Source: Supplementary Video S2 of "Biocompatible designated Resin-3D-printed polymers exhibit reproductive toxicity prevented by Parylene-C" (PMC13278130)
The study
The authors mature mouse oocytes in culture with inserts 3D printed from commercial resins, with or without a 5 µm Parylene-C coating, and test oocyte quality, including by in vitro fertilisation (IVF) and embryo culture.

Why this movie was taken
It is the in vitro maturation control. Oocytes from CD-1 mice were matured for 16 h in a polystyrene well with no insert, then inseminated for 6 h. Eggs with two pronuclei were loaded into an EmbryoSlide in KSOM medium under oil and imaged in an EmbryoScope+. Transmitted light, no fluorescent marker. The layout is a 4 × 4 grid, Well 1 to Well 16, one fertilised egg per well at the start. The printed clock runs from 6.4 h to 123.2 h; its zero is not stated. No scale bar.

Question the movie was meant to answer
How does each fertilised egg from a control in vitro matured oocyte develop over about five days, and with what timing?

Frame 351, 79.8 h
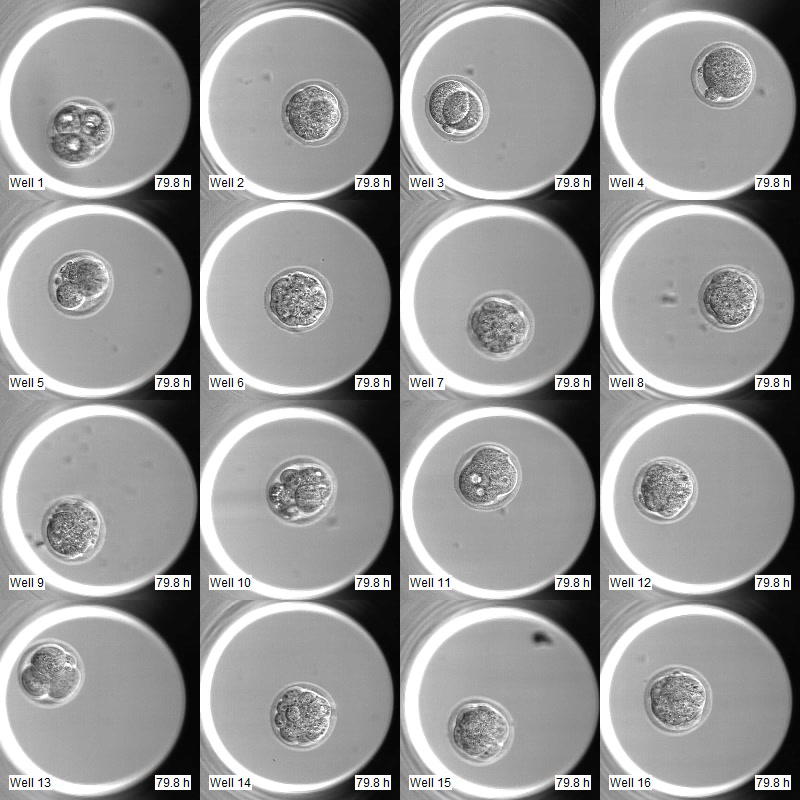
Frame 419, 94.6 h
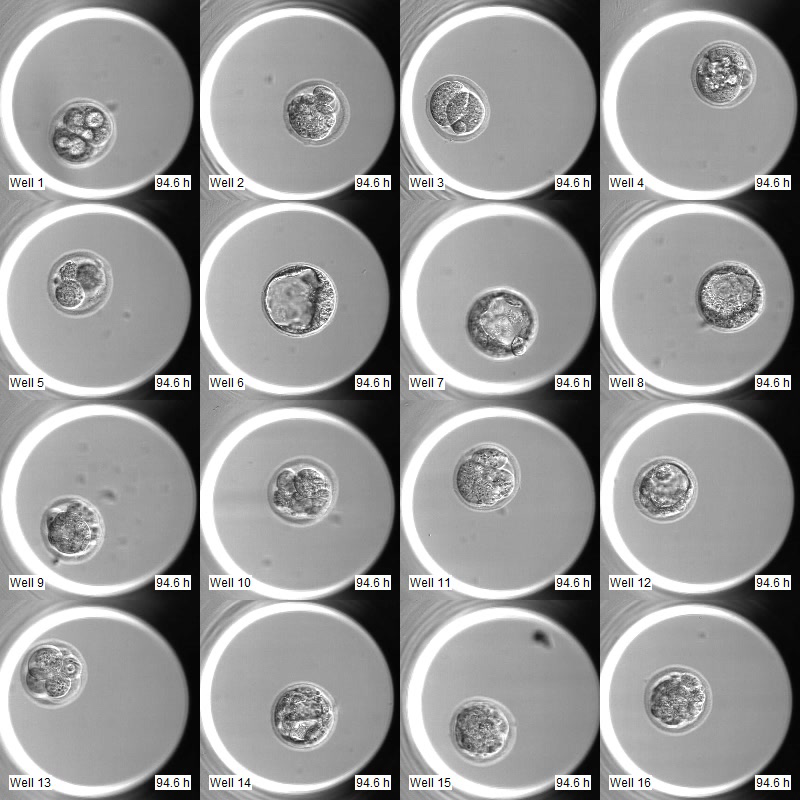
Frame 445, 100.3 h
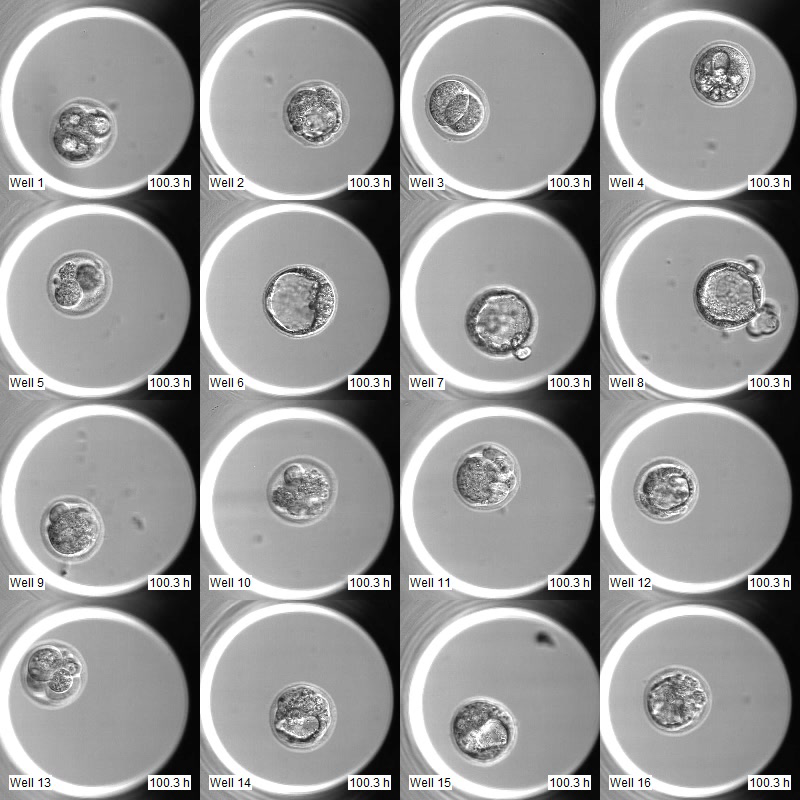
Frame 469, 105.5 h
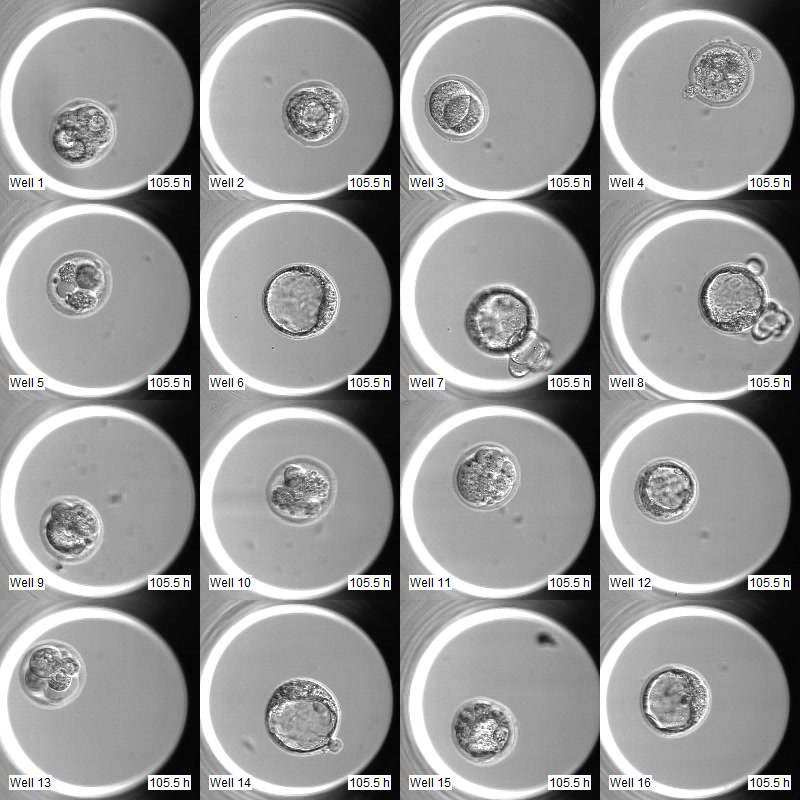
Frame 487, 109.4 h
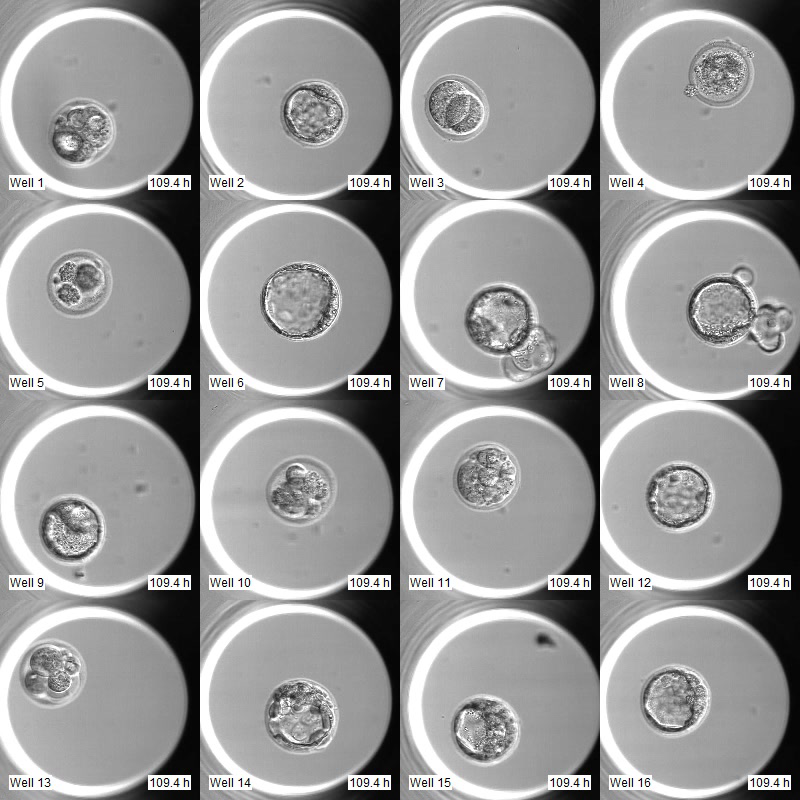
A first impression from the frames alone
A fused single cell runs a fluid programme on the blastocyst schedule, stretches its zona, then bursts. Seen: after its two blastomeres merged, Well 4 stayed one undivided cell for over 30 h. It filled with vacuoles from about 86 h, within 1 to 2 h of the first blastocoels in Wells 8, 7 and 6. The vacuoles grew larger and fewer, the cell stretched the zona by about 18%, and it ruptured between about 103.1 and 103.3 h. Known: single-celled embryos made by fusing mouse blastomeres can form fluid vacuoles (PMC8096435). Inference: the start of fluid transport may follow a developmental clock that needs neither cell number nor cell contacts. Here the fusion was spontaneous, and one cell's swelling was strong enough to load the zona as a blastocoel would. Degenerative vacuolation that happens to match this timing is the main alternative.

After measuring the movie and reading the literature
Fused embryo cell fills with vacuoles and bursts
In one mouse embryo whose two cells merged back into one, growing vacuoles appeared when its fastest neighbours formed their fluid cavity, and the cell stretched its shell by about 8% and burst, but a second merged embryo did none of this.

What is missing comes first. Whether Well 4 pumps fluid like a trophectoderm needs a pump inhibitor, a viability dye and lineage markers, none of which a transmitted-light movie provides. The one repeat available went against the idea: of 2 embryos among 32 that re-fused from two cells and stayed single, only Well 4 vacuolated coarsely and burst; media-3 Well 13 did not by 123 h.

What is seen is clear. Well 4 cleaved near 18.5 h, had two outlined cells at 53.1 h and was one sphere at 53.6 h. Near 82-83.5 h its nuclear spots faded and its outline buckled. Central vacuoles appeared at 82.2-85.4 h, depending on the threshold, and enlarged for about 18 h. Between 103.1 and 103.3 h it ruptured. The zona stretched 8%, not 18%, and only in the last 2.6 h; W6 and W7 reach 16% and 12% with the same code. It recoiled at rupture, so it was under elastic load.

The timing match is with the earliest 3 of 7 siblings timed (84.6-86.1 h); the other four cavitate at 88.7 to 100.9 h. One coincidence within so wide a window is weak. Unfused Wells 1 and 11 make vacuoles at about 62-66 h, well before cavitation, so vacuoles alone are no blastocyst marker. Their zonae stay flat, which sets Well 4's swelling apart; but late loss of volume control in a dying cell could also stretch a zona. The stretch also starts about 15 h after the vacuoles, unlike the quicker expansion of W6 and W7.

I give blastocyst-type fluid transport 50% and arrest-related vacuolation 38%. The first leads mainly on precedent. PMC8096435 showed that single-celled embryos, made by fusing wild-type morulae or by removing two myosins, swell at blastocyst time, fill with enlarging vacuoles and grow at normal rates; ATP1A1 and AQP3 lie on the mutant vacuoles. It already concludes that fluid accumulation is cell-autonomous and proceeds without successful cleavage. The developmental-clock idea is therefore not new, and this movie does not test it.

The source paper does not mention the event in the text, Figure 5 legend or supplement read, or in Fig. S3. The Figure 5 image was unavailable. What remains is one spontaneous two-cell-stage case with a measured stretch and rupture, beside one fused embryo that did neither. A series of deliberately fused two-cell embryos, timed against siblings, with ouabain and dye, would settle it.

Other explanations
1. Arrest-related or degenerative vacuolation, ending in osmotic swelling and lysis, that matches the siblings by chance: about 38%. For: vacuoles in unfused main W1, W11 and media-3 W16 (by 81.6 h) off the blastocyst schedule; late zona load immediately before death; the fused counterexample W13. Against: W1, W11 show no zona load; 18 h of orderly vacuole growth. Late loss of volume control would also stretch the zona, so the stretch does not by itself separate the readings.
2. A failed mitosis (shape change and fading nuclear spots, f360-368) triggers vacuolation: about 10% as sole cause. Seen once; DNA was not visible.
3. Artefact (splice, focus, drift): below 2%. Clock advances regularly at checked frames; zona baseline sd 0.14 px.
4. Two overlapping cells, not one: below 5%. The boundary vanishes at f230-231 and one sphere remains. Transmitted light cannot exclude a hidden membrane.

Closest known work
PMC8096435 (opened) is nearest. Wild-type embryos with all blastomeres fused at late morula (growth measured in 7), and myosin mutants failing every cleavage (18 of 53 embryos; growth measured in 4), become single cells that swell at blastocyst time and form enlarging fluid vacuoles at normal growth rates; it concludes fluid accumulation is cell-autonomous and proceeds independently of cleavage. Same: single cell, vacuoles, growth, timing. Different here: fusion spontaneous and at the two-cell stage in an embryo from an in vitro matured oocyte, zona stretch of 8% measured, rupture. Left as new: one such case, and one fused counterexample.
PMC12800424 (opened): two-cell electrofusion and cytokinesis failure; no vacuole passage returned.
PMC7290713 (opened): electroporation-induced two-cell fusion, scored for fusion and blastocyst rates.
PMC4294880 (opened): asymmetric first cleavage after IVM in mouse; no fusion passage returned.
PMC9627164 (abstract only): human embryos with vacuoles differ in blastocyst formation.

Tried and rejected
- 18% zona stretch: two methods give 8%.
- Cell-area segmentation followed the zona, so no volume claim.
- Zona fits failed or were sparse for main W3, W13 and media-3 W6; media-3 W16 was noisy (66-69 px) and W13 fitted in only 32 frames (66.2-66.7 px). W3 and W6 are not used as zona controls.
- W8's +20% frame withdrawn as a fit to herniated material.
- The texture metric also responds to cell boundaries and focus: in W13 it rises from 0.06 to about 0.13 without visible coarse vacuoles, so across wells it is used only with images.
- No scale bar in the movie, so no comparison with published growth rates.

